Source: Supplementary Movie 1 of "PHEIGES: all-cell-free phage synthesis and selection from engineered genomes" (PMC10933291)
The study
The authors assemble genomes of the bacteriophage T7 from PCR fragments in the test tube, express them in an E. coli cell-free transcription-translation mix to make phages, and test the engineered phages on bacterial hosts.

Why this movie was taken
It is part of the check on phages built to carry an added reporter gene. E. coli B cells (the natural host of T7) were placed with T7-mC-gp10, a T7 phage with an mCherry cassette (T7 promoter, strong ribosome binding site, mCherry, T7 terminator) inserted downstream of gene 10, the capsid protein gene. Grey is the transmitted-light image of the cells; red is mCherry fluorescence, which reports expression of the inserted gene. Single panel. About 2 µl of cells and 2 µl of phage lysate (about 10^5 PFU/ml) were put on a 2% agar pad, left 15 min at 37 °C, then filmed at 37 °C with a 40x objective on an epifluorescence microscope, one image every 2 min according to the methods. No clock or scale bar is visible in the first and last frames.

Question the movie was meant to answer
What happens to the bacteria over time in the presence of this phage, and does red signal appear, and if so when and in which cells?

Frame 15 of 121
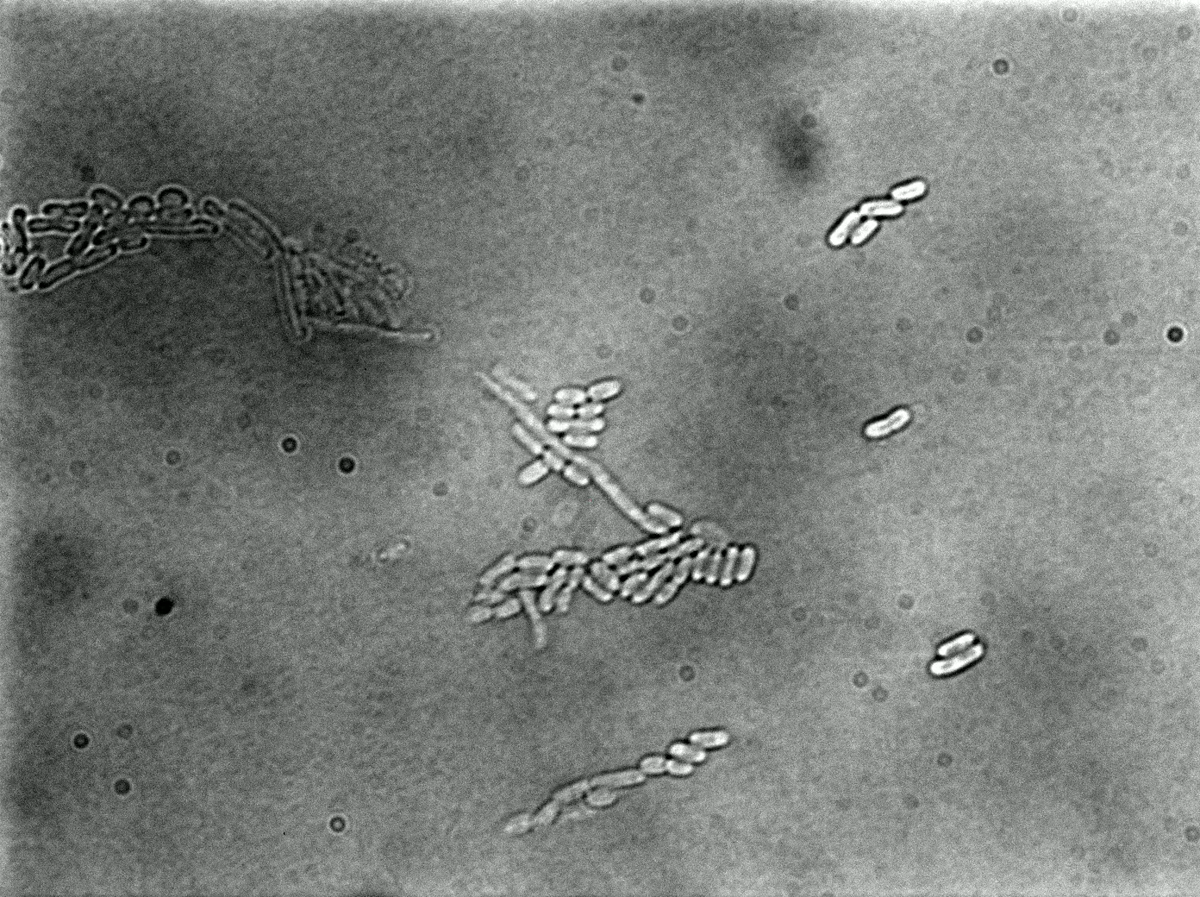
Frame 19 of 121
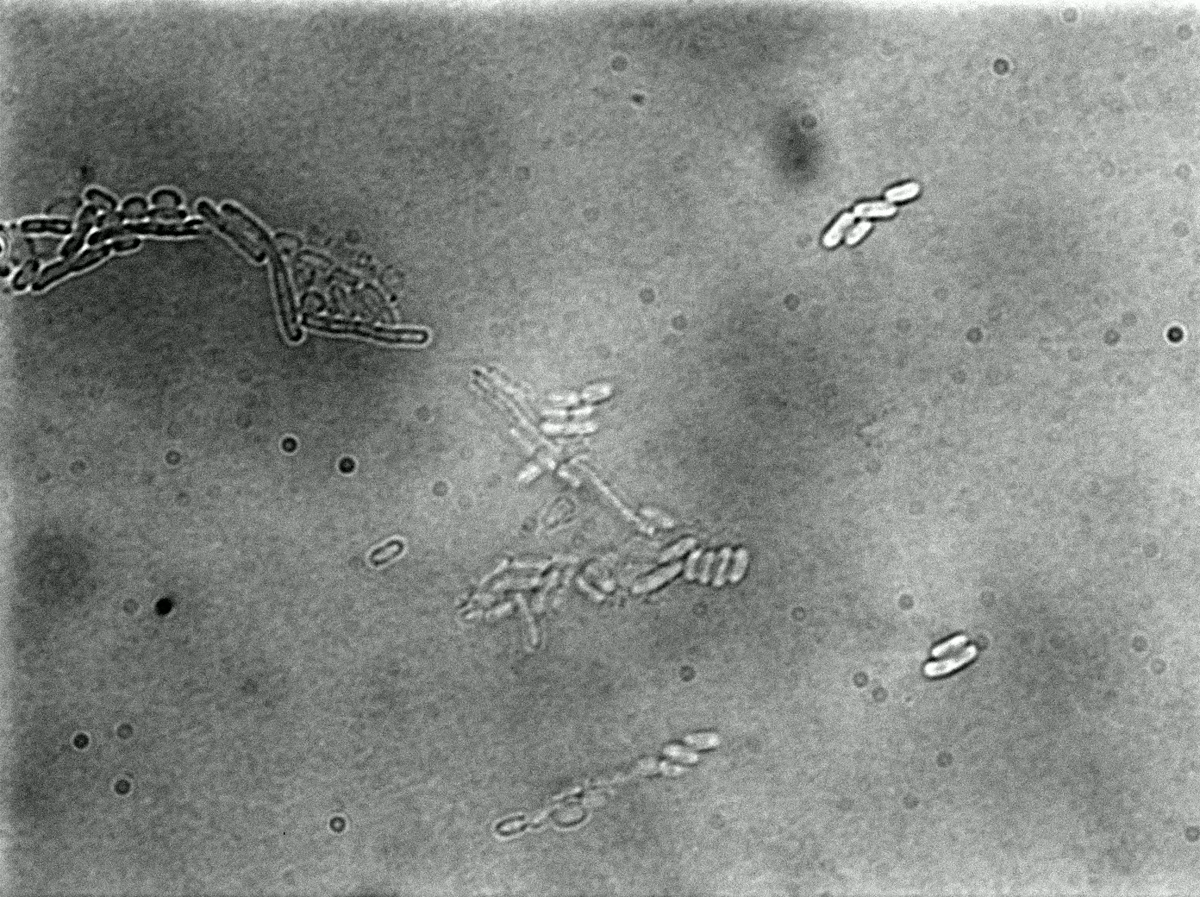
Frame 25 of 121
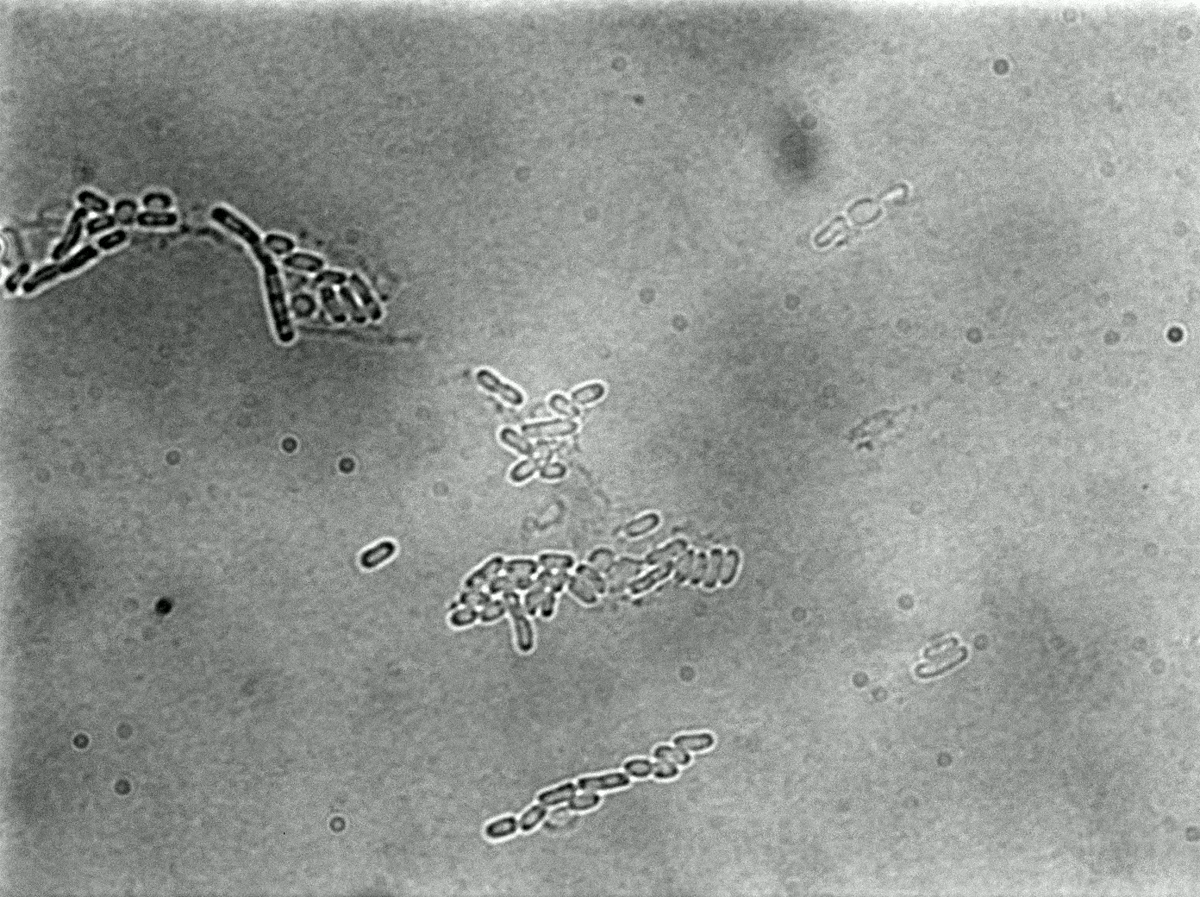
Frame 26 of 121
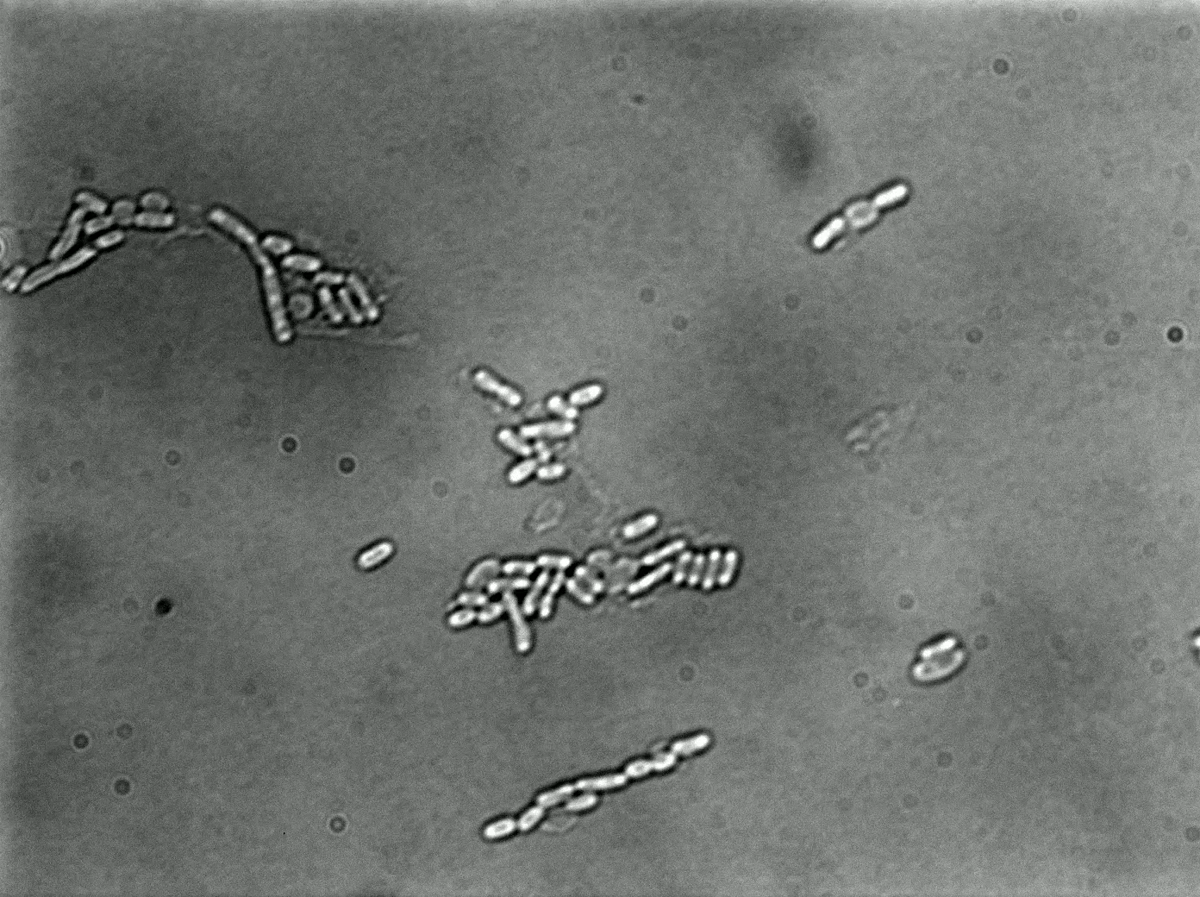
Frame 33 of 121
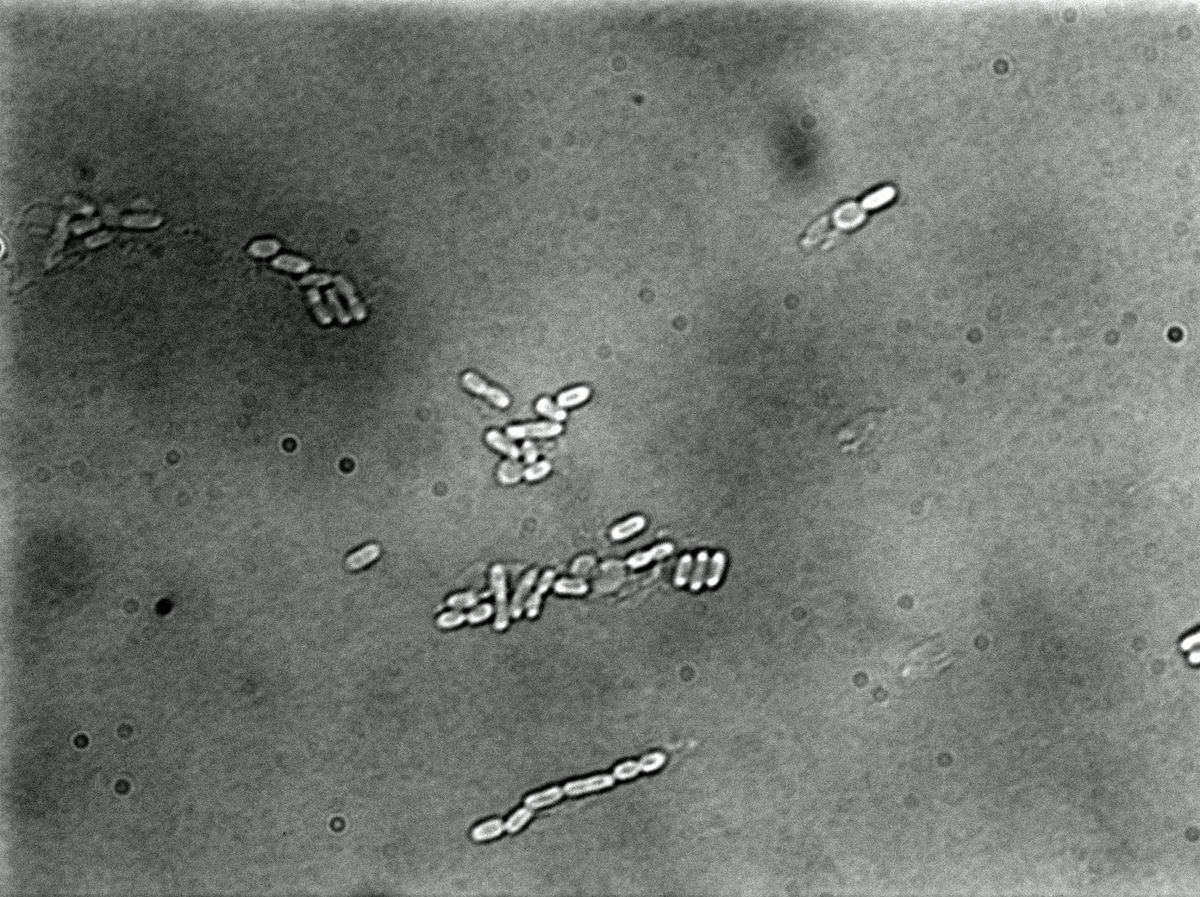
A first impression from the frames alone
A cell rounds up about two hours before it shows any clear mCherry, an order and delay that simple late-gene timing does not explain. Seen: the cell domes at frame 14, stays a closed ring, gains clear mCherry only around frame 80 and keeps it to about 87. Established: endolysin and mCherry should both come from T7 RNA polymerase transcription, and mCherry maturation in other E. coli takes about an hour or more. Inference: if endolysin made inside caused the rounding, the reporter should have appeared much earlier. One alternative is that the wall was cut from outside by lysis enzymes released by neighbours or carried in the lysate, and infection came later. Others are that expression stalled and resumed, that maturation lacked oxygen, or that the signal lay below the display threshold. Dark-rimmed images around frames 61-76 show at most a trace, so bright glare alone does not explain the delay.

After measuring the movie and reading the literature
Rounded bacterium turns red two hours later
One phage-exposed bacterium swelled into a dome about two hours before the movie shows any red reporter in it, but the movie's display hides weak red light and the reporter matures slowly, so the gap does not show that infection came after the swelling.

Whether this cell was infected before or after it lost its shape cannot be decided here: there is no raw red channel, no marker of infection and no phage-free lysate control in the movie.

What is seen is solid for one cell. A rod on the upper edge of the left cluster domes at frame 14, keeps that shape through refocusing, becomes a full circle when its neighbour rounds at about 55-57, and is a ring from 60. No displayed red occurs in it in any frame from 1 to 73, and glare did not hide it. A trace appears at 74, clear red at 80-88, and little is left at 89. At the stated 2 min per frame the gap is 120-132 min.

The order is not general. Of five rounded cells followed, one rounds and later reddens, one is red first and then rounds at 73-74, and three show no clear red. Nor is red at 74-80 late for this movie: other cells first show it at about 50, 55, 62 and 76. This cell differs in having rounded so early.

The delay on screen is probably longer than the delay in the cell. Red is exactly zero before onset, and in four of four other red cells or pairs the patch starts small and widens as it brightens, as a display floor would give. Slight lengthening of the lone rod, refocusing and compression may add to this. The authors' bulk cultures show the same lag: red begins after the culture clears and reaches half its plateau about 90-100 min after the OD peak (also 11, 17). Published mCherry maturation is sigmoidal, about 70 min. I therefore favour infection by about frame 14, a stalled unlysed sphere, and slow visible maturation (about 45%, inferred).

Several results count against that. Two hours exceeds both the maturation time and the bulk onset unless the floor is high, and the floor was not measured. Red jumps at 79-81 and still climbs to 87. Ring 2 rounded alongside and never reddened. The right rod showed red before rounding. Wall damage from outside, known from Listeria, stays possible (about 20%).

The end is odd too. Red drops about 12-fold in two frames while the grey ring hardly changes, so a focus, overlay or compression effect may shape both edges (about 15% as the whole account).

Unlysed spheres are known from lambda spanin mutants. What is left is one cell with an unexplained interval. The deposited source microscopy data, which I could not open, may settle the timing.

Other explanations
A. Wall cut from outside by neighbours' lysis enzymes, infection or expression later (first reader's alternative): about 20%. For: neighbours round and lyse within a few frames of the dome; 3 of 5 followed spheres have no clear red; a related case in Listeria is published. Against: T7 enzyme would have to cross an intact outer membrane (established); lack of displayed red does not show lack of infection. Untested: no phage-free lysate, no infection marker.
B. Infected early, with expression stalled and resumed or slow continued synthesis in the sphere: about 15%. For: red still climbs at 81-87. Against: same display limits.
C. Focus, overlay or compression effect as the whole account of the red in this ring: about 15%; likely contributor to the abrupt edges. For: on at 79-81 and off at 87-89 with unchanged grey ring; at frame 80 other cells lose about 10-20%, and the faint top-right cell about 40%, while the ring gains; a neighbouring ghost shows brief faint red near 99-100. Against: the spot moves with the ring through nine frames.
D. Two cells linked in error: under 2%.
E. Oxygen limitation of maturation: about 3%, not testable here.

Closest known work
Nearest opened: PMC10933291 (source): bulk red lags OD collapse; same reporter cassette and host, not single cells. Left as new: one cell in which rounding precedes visible red by about 2 h.
PMC10865782 (opened): lambda spanin-mutant infections end as intact spheres, and secreted endolysin rounds cells evenly; differs in phage, mutation and lack of a reporter delay.
PMC9981463 (opened): in Listeria, endolysin from lysed neighbours makes uninfected cells wall-less, tested with a late-promoter reporter phage; logic of rival A, but Gram-positive and osmotically stabilised.
PMC3796512 (opened): mCherry matures sigmoidally in E. coli, about 70 min; no phage.
Not opened (search openings only): PMC8437236, review of wall loss as phage escape; PMC8365609, T7 holin deletion delays lysis. Searches in checks showed no title or opening reporting this sequence; full texts of those hits were not read.

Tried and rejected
Different cells at 14 and 80: rejected. Glare hiding red in the dome: rejected for frames 1-73 (0% saturated). Red hidden by poor focus in 61-73: unlikely, since ring contrast is steady and other cells read red. Back-extrapolating onset from the red slope: dropped, because of the unmeasured floor, compression, and R near saturation in 21 of 141 bright red ring pixels at frame 87. Loss at 88-89 as lysis: not supported. My earlier statement that the lone rod does not grow was wrong: its outline lengthens about 10% between 49 and 90; the floor argument now rests on four cells or pairs and is weaker for each.

